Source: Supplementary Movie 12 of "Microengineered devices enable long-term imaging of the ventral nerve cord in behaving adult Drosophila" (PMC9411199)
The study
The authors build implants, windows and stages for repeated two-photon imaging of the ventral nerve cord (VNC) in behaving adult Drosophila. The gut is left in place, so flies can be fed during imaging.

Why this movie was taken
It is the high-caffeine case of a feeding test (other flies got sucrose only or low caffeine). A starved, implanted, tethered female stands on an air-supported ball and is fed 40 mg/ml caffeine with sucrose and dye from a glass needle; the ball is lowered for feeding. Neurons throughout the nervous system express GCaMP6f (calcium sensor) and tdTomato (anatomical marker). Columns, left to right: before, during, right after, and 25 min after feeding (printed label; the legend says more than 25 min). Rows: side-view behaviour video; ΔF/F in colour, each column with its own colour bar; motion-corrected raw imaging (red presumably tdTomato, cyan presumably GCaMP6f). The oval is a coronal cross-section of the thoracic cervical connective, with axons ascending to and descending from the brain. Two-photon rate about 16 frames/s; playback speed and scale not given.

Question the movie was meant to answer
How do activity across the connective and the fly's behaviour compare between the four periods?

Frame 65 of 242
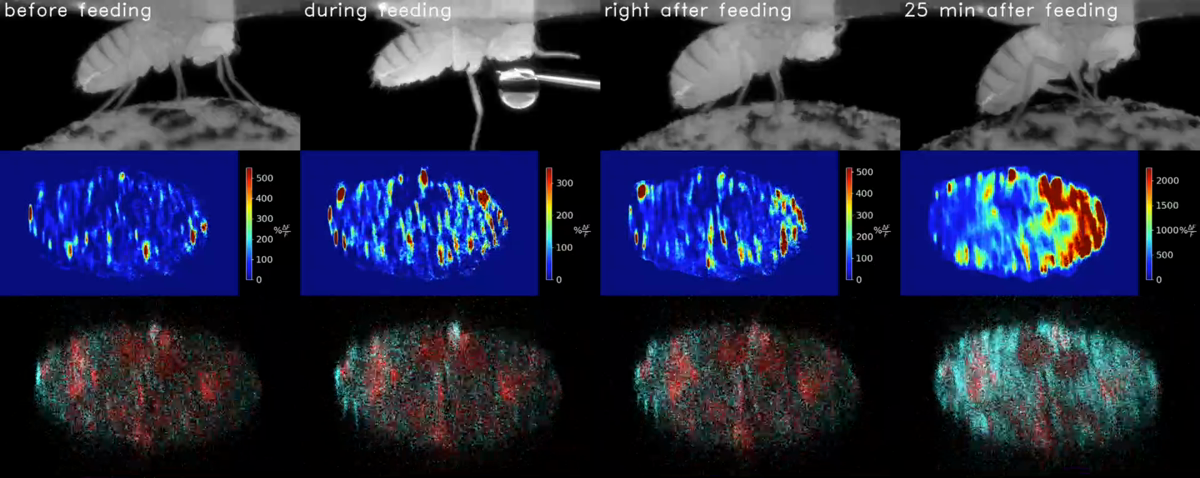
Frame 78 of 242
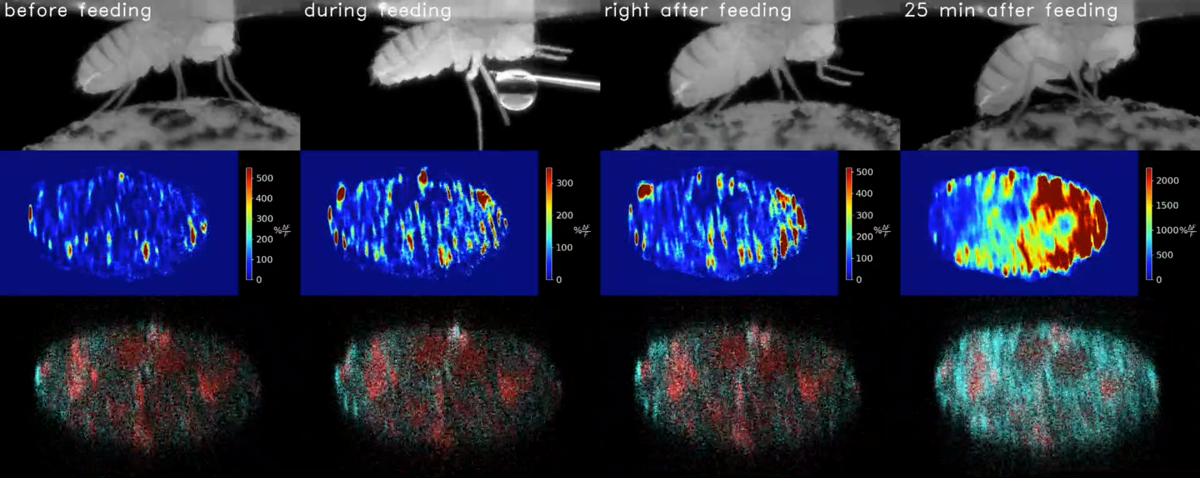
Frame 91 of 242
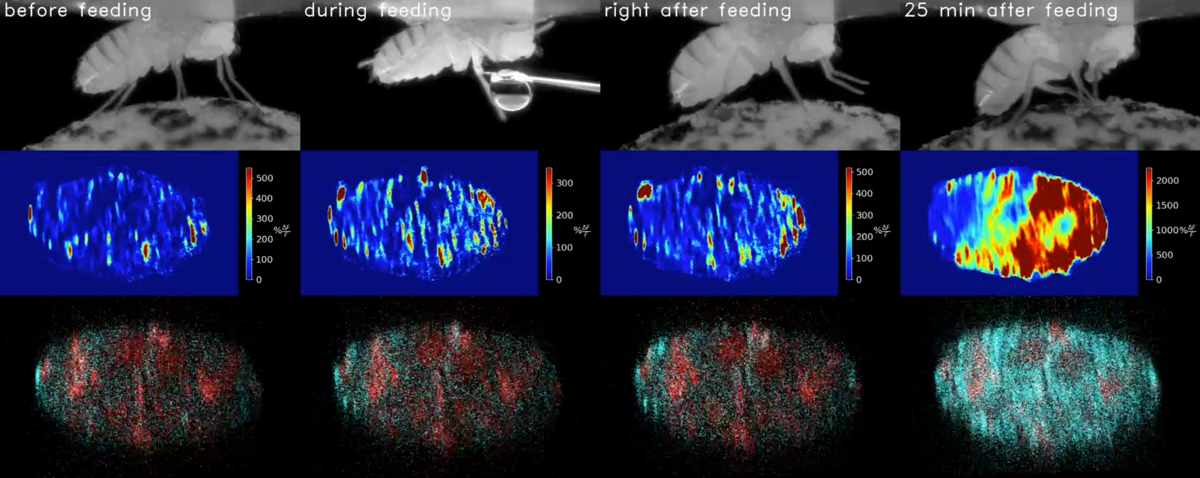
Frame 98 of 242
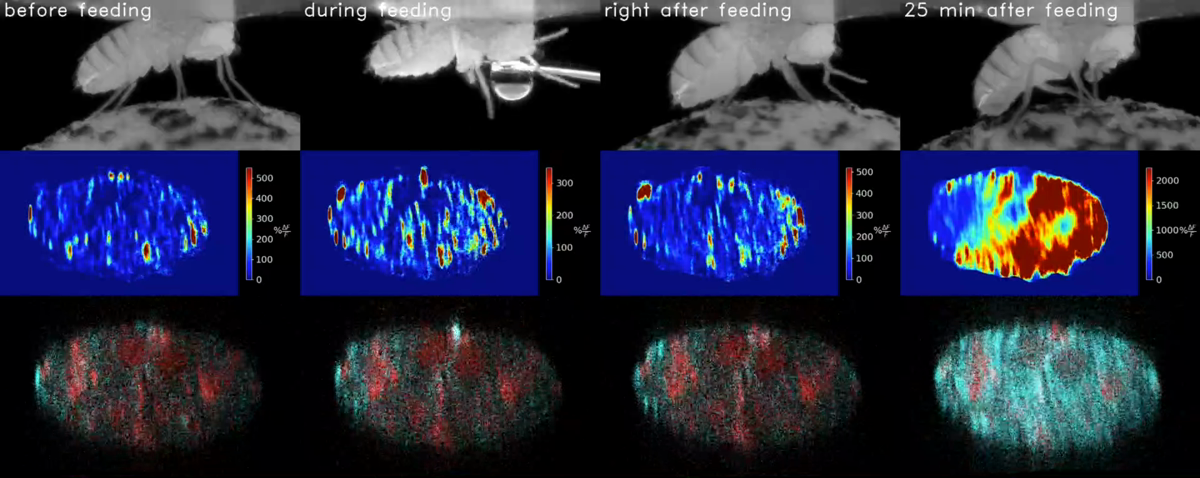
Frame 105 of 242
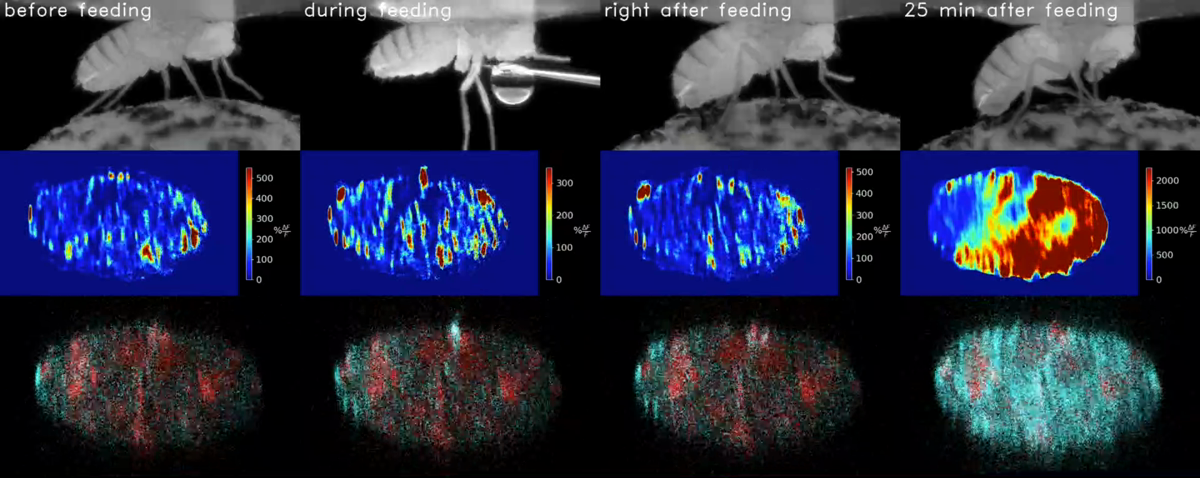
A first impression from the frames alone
The first-active midline axons lose their GCaMP signal while the rest of the connective peaks, then partly regain it. Seen: this cluster has the strongest raw GCaMP at frames 1-56. By about frames 90-145 it is a tdTomato-dominated island in a section otherwise full of GCaMP, and the map shows a low notch there. From about frame 207 it looks mixed again, as the wave recedes. The notes record only partial dimming. Inference: these axons may enter depolarisation block, be inhibited, or lose their excitatory input exactly when their neighbours load. They are the same locus that follows movement with a lag in the other periods. A uniform drug-driven calcium release would not predict a fall in one group at the peak. If they carry an arousal or body-state signal, its loss could relate to the motionless state.

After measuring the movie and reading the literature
Midline nerve fibres dim while the wave peaks
In one caffeine-fed fly, and clearly in only one of the five waves shown, a small bundle of nerve fibres at the top midline of the neck loses about 40% of its calcium signal while nearly all other fibres light up, a course the paper plots in a figure but does not discuss.

At the top midline of the neck connective, just above the Giant Fibers, a small bundle of axons is the brightest calcium signal before the caffeine wave. The first reader saw it go dim as the rest lit up.

Clearly, this happens in 1 of 5 waves, in 1 of 3 flies. There it is real. With a mask drawn on the red anatomical marker, the left half falls from 204 to 124 display units while the section mean rises from 54 to 140. Red falls by 12% at most, the image does not shift sideways, and almost nothing is clipped. Removing light from the surround makes the fall larger. It is half complete by frame 68; the section peaks at 121. The right half falls much less, and a brightness-based mask gives -22% instead of -40%.

The fall is not unusual in size. The bundle loses 37-50% in 4 of 11 panels with no wave, when the section is also declining. What is unusual is falling while the section rises: -41% here, never beyond -26% in those 11 panels.

Recovery is weaker than described: the level is flat to about frame 230, then rises in the last frames. The mixed look from 207 is mostly the surround fading. The idea that its loss relates to stillness is not supported, because the fly is already still when the bundle is brightest.

In Movie 13 the first column is the same wave. In the fly's second wave and both waves of fly 2, the bundle falls at or after the peak. In fly 3 it rises with everything else, with some clipping.

The source paper plots all of this. Its dorsal ROI is past its maximum when the others peak in the first fly (Fig. 4i, Supplementary Fig. 13e), declines mildly in the second (13h) and peaks with the rest in the third (13k). The text says only that activity starts dorsomedially.

Why it falls is untested. The end of one of the bundle's ordinary bouts is the leading reading, at about 40%; loss of drive or inhibition during the wave about 30%; depolarisation block, an order recorded with voltage in mouse slices, about 15%. Calcium in one plane cannot separate them; the test is voltage or spikes from identified midline axons over many waves. The finding is real in one wave, variable, already plotted, and so scored low.

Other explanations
1) Depolarisation block: for, brightest axons fail early under a convulsant-like load, an order known in mouse slices; against, calcium returns towards rest, where a sustained depolarisation would be expected to hold it up at first (inference); untested without voltage. About 15%.
2) Axial motion: for, tdTomato falls by up to 12%, and one optical plane cannot exclude it; against, lateral shift 0.1 px or less and green falls three times as much. About 6%.
3) Display or overlay balance only: against, the green channel itself falls 39%. About 4%. It does explain most of the apparent regain at frame 207.
4) Fluorescence from other axons in the mask, or another cause: about 5%. Mask dependence and the weak right half count for this.
5) Uniform drug-driven calcium release in every axon: does not predict this fall, but one bundle in one wave does not decide it for the rest; the paper leaves release versus firing open.
6) Loss of this signal causes the motionless state: contradicted, stillness comes before the fall.

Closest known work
PMC9411199 (opened): the nearest; same data, Fig. 4i and Supplementary Fig. 13e/h/k plot this course. Left as new: only the remark that the bundle falls in absolute raw signal with near-stable tdTomato, and that a fall of this size also occurs without a wave.
PMC10076225 (opened, passages): ascending axons in the same connective encode walking, rest, grooming, proboscis extension; the passages read do not identify this bundle; no caffeine.
PMC9605690 (opened, passages): descending axons encoding walking lie across the dorsal connective, some rest-encoding ones medially; no caffeine.
PMC12295800 (opened, passages): mouse slices in 4-aminopyridine; fast-spiking interneurons fire, enter depolarisation block, and pyramidal cells then fire (15 of 15 pairs). Same order; differs in species, drug, and use of voltage.
PMC8044138 (opened, passages): spreading depression silences seizures in mouse and is said to occur from insect to man; field-level.
PMC5579280 (not opened, abstract): spreading depolarisation in locust cord at chill coma; no calcium imaging of axons stated in the abstract.

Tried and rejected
First crop began at row 330 and cut off the cluster; redone from row 295. Overlay balance, lateral shift, duplicates and clipping tested and rejected for Movie 12. Movie 13 column 1 rejected as an independent repeat. Link to onset of stillness rejected. Recovery from frame 207 rejected in favour of an uptick after about frame 230. My earlier statement that no such fall occurs in control panels was wrong: a check finds equal falls in 4 of 11 panels without a wave, differing only in that the section declines too. My earlier statement of a measured link to movement is also withdrawn: a check correlated the bundle with the section mean; its link to movement is by eye from the plotted traces. Fly 3 is partly clipped, so its display data alone are not a clean test.

